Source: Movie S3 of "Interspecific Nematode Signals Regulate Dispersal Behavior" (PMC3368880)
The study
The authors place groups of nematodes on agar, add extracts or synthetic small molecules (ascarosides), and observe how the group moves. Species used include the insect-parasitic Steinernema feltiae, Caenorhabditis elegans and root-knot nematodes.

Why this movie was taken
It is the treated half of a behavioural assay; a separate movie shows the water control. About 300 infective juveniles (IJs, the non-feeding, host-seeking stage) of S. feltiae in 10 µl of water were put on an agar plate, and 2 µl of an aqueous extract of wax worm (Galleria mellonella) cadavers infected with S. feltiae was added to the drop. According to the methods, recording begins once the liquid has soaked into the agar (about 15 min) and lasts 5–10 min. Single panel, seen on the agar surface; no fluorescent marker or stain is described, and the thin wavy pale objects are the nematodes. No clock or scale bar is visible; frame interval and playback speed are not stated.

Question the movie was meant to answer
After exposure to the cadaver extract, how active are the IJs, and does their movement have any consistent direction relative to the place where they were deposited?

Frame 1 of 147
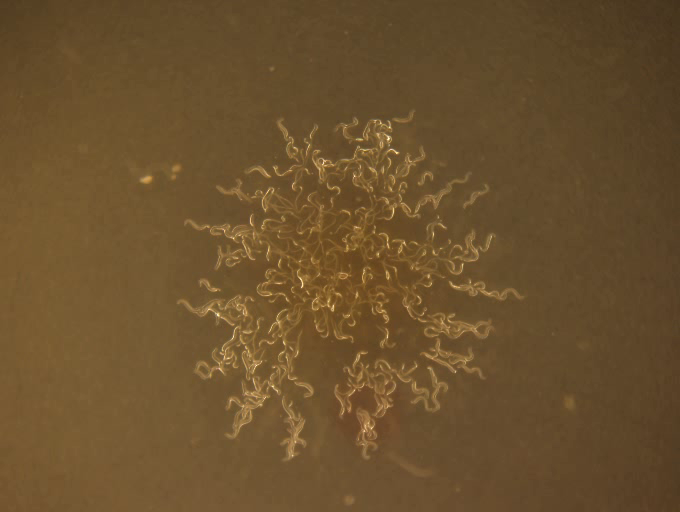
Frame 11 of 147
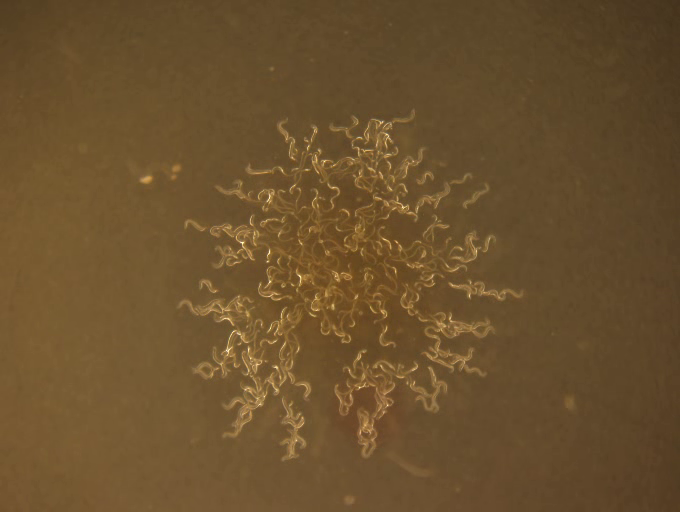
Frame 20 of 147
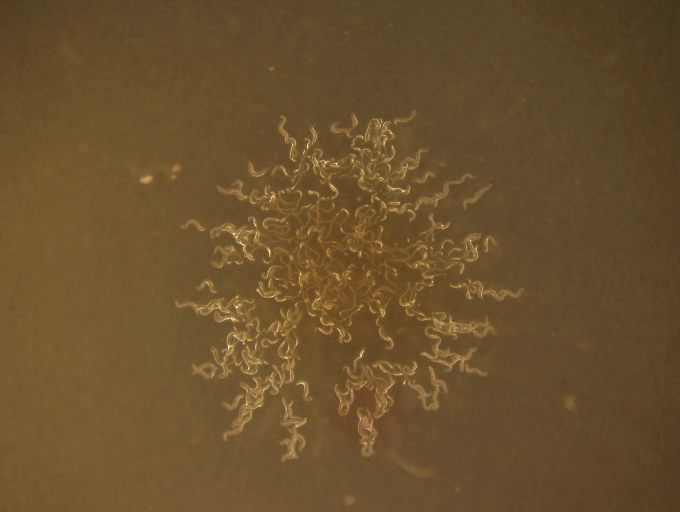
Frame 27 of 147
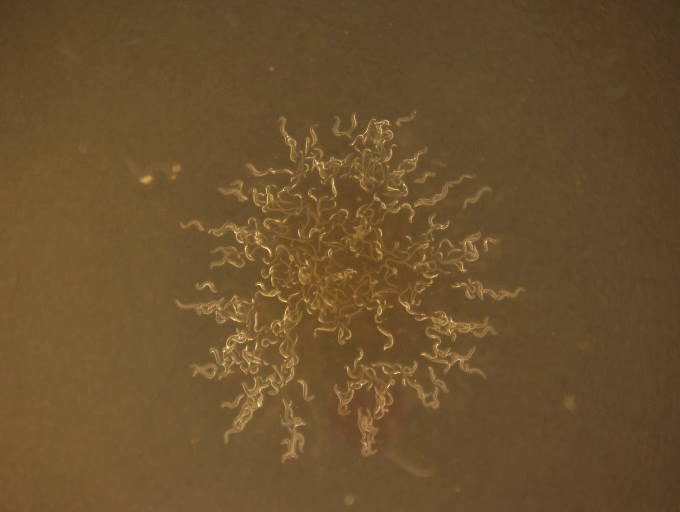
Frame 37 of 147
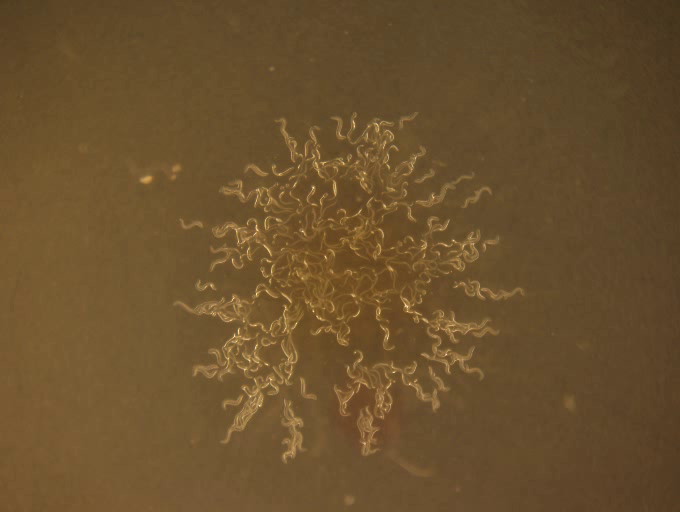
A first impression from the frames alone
Marginal juveniles are oriented and creep radially outward while the centre stays occupied. Tips on the left, upper and right sides lie farther out at frame 147 than at frame 1, in opposing directions, while agar specks stay fixed, so drift cannot explain it. My interval notes record bends passing from the outer to the inner end of marginal bodies. In established nematode mechanics this means forward crawling with the head outward. The movement is confined to the edge: no mass exit occurs, which suggests arousal everywhere but effective direction only at the rim. The cause (extract, crowding or drying) is inference.

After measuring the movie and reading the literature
Treated worms at the rim crawl outward
On one plate of young insect-parasitic worms treated with cadaver extract, most worms at the edge of the drop crawl outward while those on the one water plate stay put, as the paper itself reports; whether only the edge has a direction could not be tested.

Two tests this claim needs could not be run: headings in the centre, where bodies overlap, and a water plate with equally active worms. So neither 'direction only at the rim' nor extract as the cause is shown by these movies.

Infective juveniles leave a spent insect in a burst of activity, and the paper asks whether cadaver extract triggers this. The first reader saw rim worms creeping outward around a full centre.

The creep is real on this one plate. The background is fixed. The crowd's edge advanced in 30 of 36 directions and receded in 5. After merging neighbouring measurements into 28 separate tips, 18 advanced, 5 retreated and 5 did neither; on the water plate 2 of 21 advanced and 6 retreated. Two free worms moved about 10 and 17 pixels, a third to two thirds of a body length.

The marginal worms are driving themselves. Bends ran from outer to inner end in 22 of 28 tips and the reverse in 2. Reversing time flipped the result, and an added artificial wave was detected on both plates, so the measure works. Taking the outer end as the head is an inference from nematode mechanics.

One result cuts against a specific effect of extract on direction. Only 4 water tips bent appreciably, and 3 of these also ran outer to inner, none the reverse. Four is too few, but any active worm at a rim may simply face free space. The plates also differed in spread at the start, 166 against 112 pixels. Other work separates activity from dispersal: foreign-species macerate nearly stopped S. feltiae dispersing in columns although worms on agar stayed more mobile than water controls.

The centre stays occupied, and its pixels change more than the rim's (12.2 against 7.8), though crowding affects that measure. 'No mass exit' probably reflects a clip of only two to four undulations; the frame rate is unknown. Figure 1C appears to show the same plate, probably later: five agar marks align within 2 pixels, and 20 hand-picked isolated worms lie 200-340 pixels out, beyond the movie's 171-pixel mean front. Its centre is still occupied, so departure is gradual.

Tips advanced at about a fifth of bend-wave speed in 18 selected strips; slip or hindrance could explain this.

The source paper already states the result: treated juveniles are active and disperse from the centre, water-treated ones do not. Later work repeats the assay. What remains new is a count of bend directions on one plate, a useful check on a known behaviour. Interest is low.

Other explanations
1) Drift or focus change: rejected; fixed background, opposite directions. ~0.01.
2) Passive carriage by spreading liquid: does not predict 22 v 2 ordered bends; a small contribution is not excluded. ~0.05 as main cause.
3) Crowd geometry: any active worm at a rim has free space only outward. Supported by 3 of the 4 active water tips showing the same bend direction (too few to decide). Probably contributes, ~0.5.
4) Different wetness, density or spread: front radius at start ~166 px extract v ~112 px water. Not excluded, ~0.25.
5) Real centre-versus-rim difference in direction: untested; ~0.1.
6) Slip: tip speed over bend-wave speed is median 0.18 (IQR 0.12-0.29; 18 of 19 strips selected for clear inward bends, overlapping). Hindrance by neighbours would also lower it, so slip is not shown.

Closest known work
Nearest: PMC3368880 (opened, source), the same outward dispersal in the same movie. Left as new: only the count of marginal bend directions and displacements on this plate, which is a check, not a finding.
PMC7109026 (opened passages): same drop-on-agar assay, S. feltiae and S. carpocapsae leaving a 1.3 cm circle; counts leavers, no rim mechanics.
PMC6783912 (opened passages): about 250 IJs in a central pellet, prenol v water, share leaving a central zone.
PMC8672421 (opened passages): S. feltiae disperses more in columns after its own species' macerate but almost stops after H. bacteriophora macerate, though still moving more on agar than water worms: activity and dispersal can separate.
PMC10940270 (opened passages): grouping in sand; no agar rim.
PMC2430527 (opened passages): C. elegans crawls on plates almost without slip and swims with much slip.

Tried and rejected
Strip kymograph for left worm W3 locked onto a neighbour; lags discarded. Single-lag cross-correlation aliased, replaced by a spectral direction index. First sector +40.5 px in a check looks like a tracking jump; medians used. Unmerged strip counts overstate n; merged in a check. Rise in far worm pixels is not used as main evidence because detection rose 13% everywhere. A check returned nothing and a check failed on a syntax error. Original video metadata unavailable, so no frame rate. Central headings and blind head identification not possible.

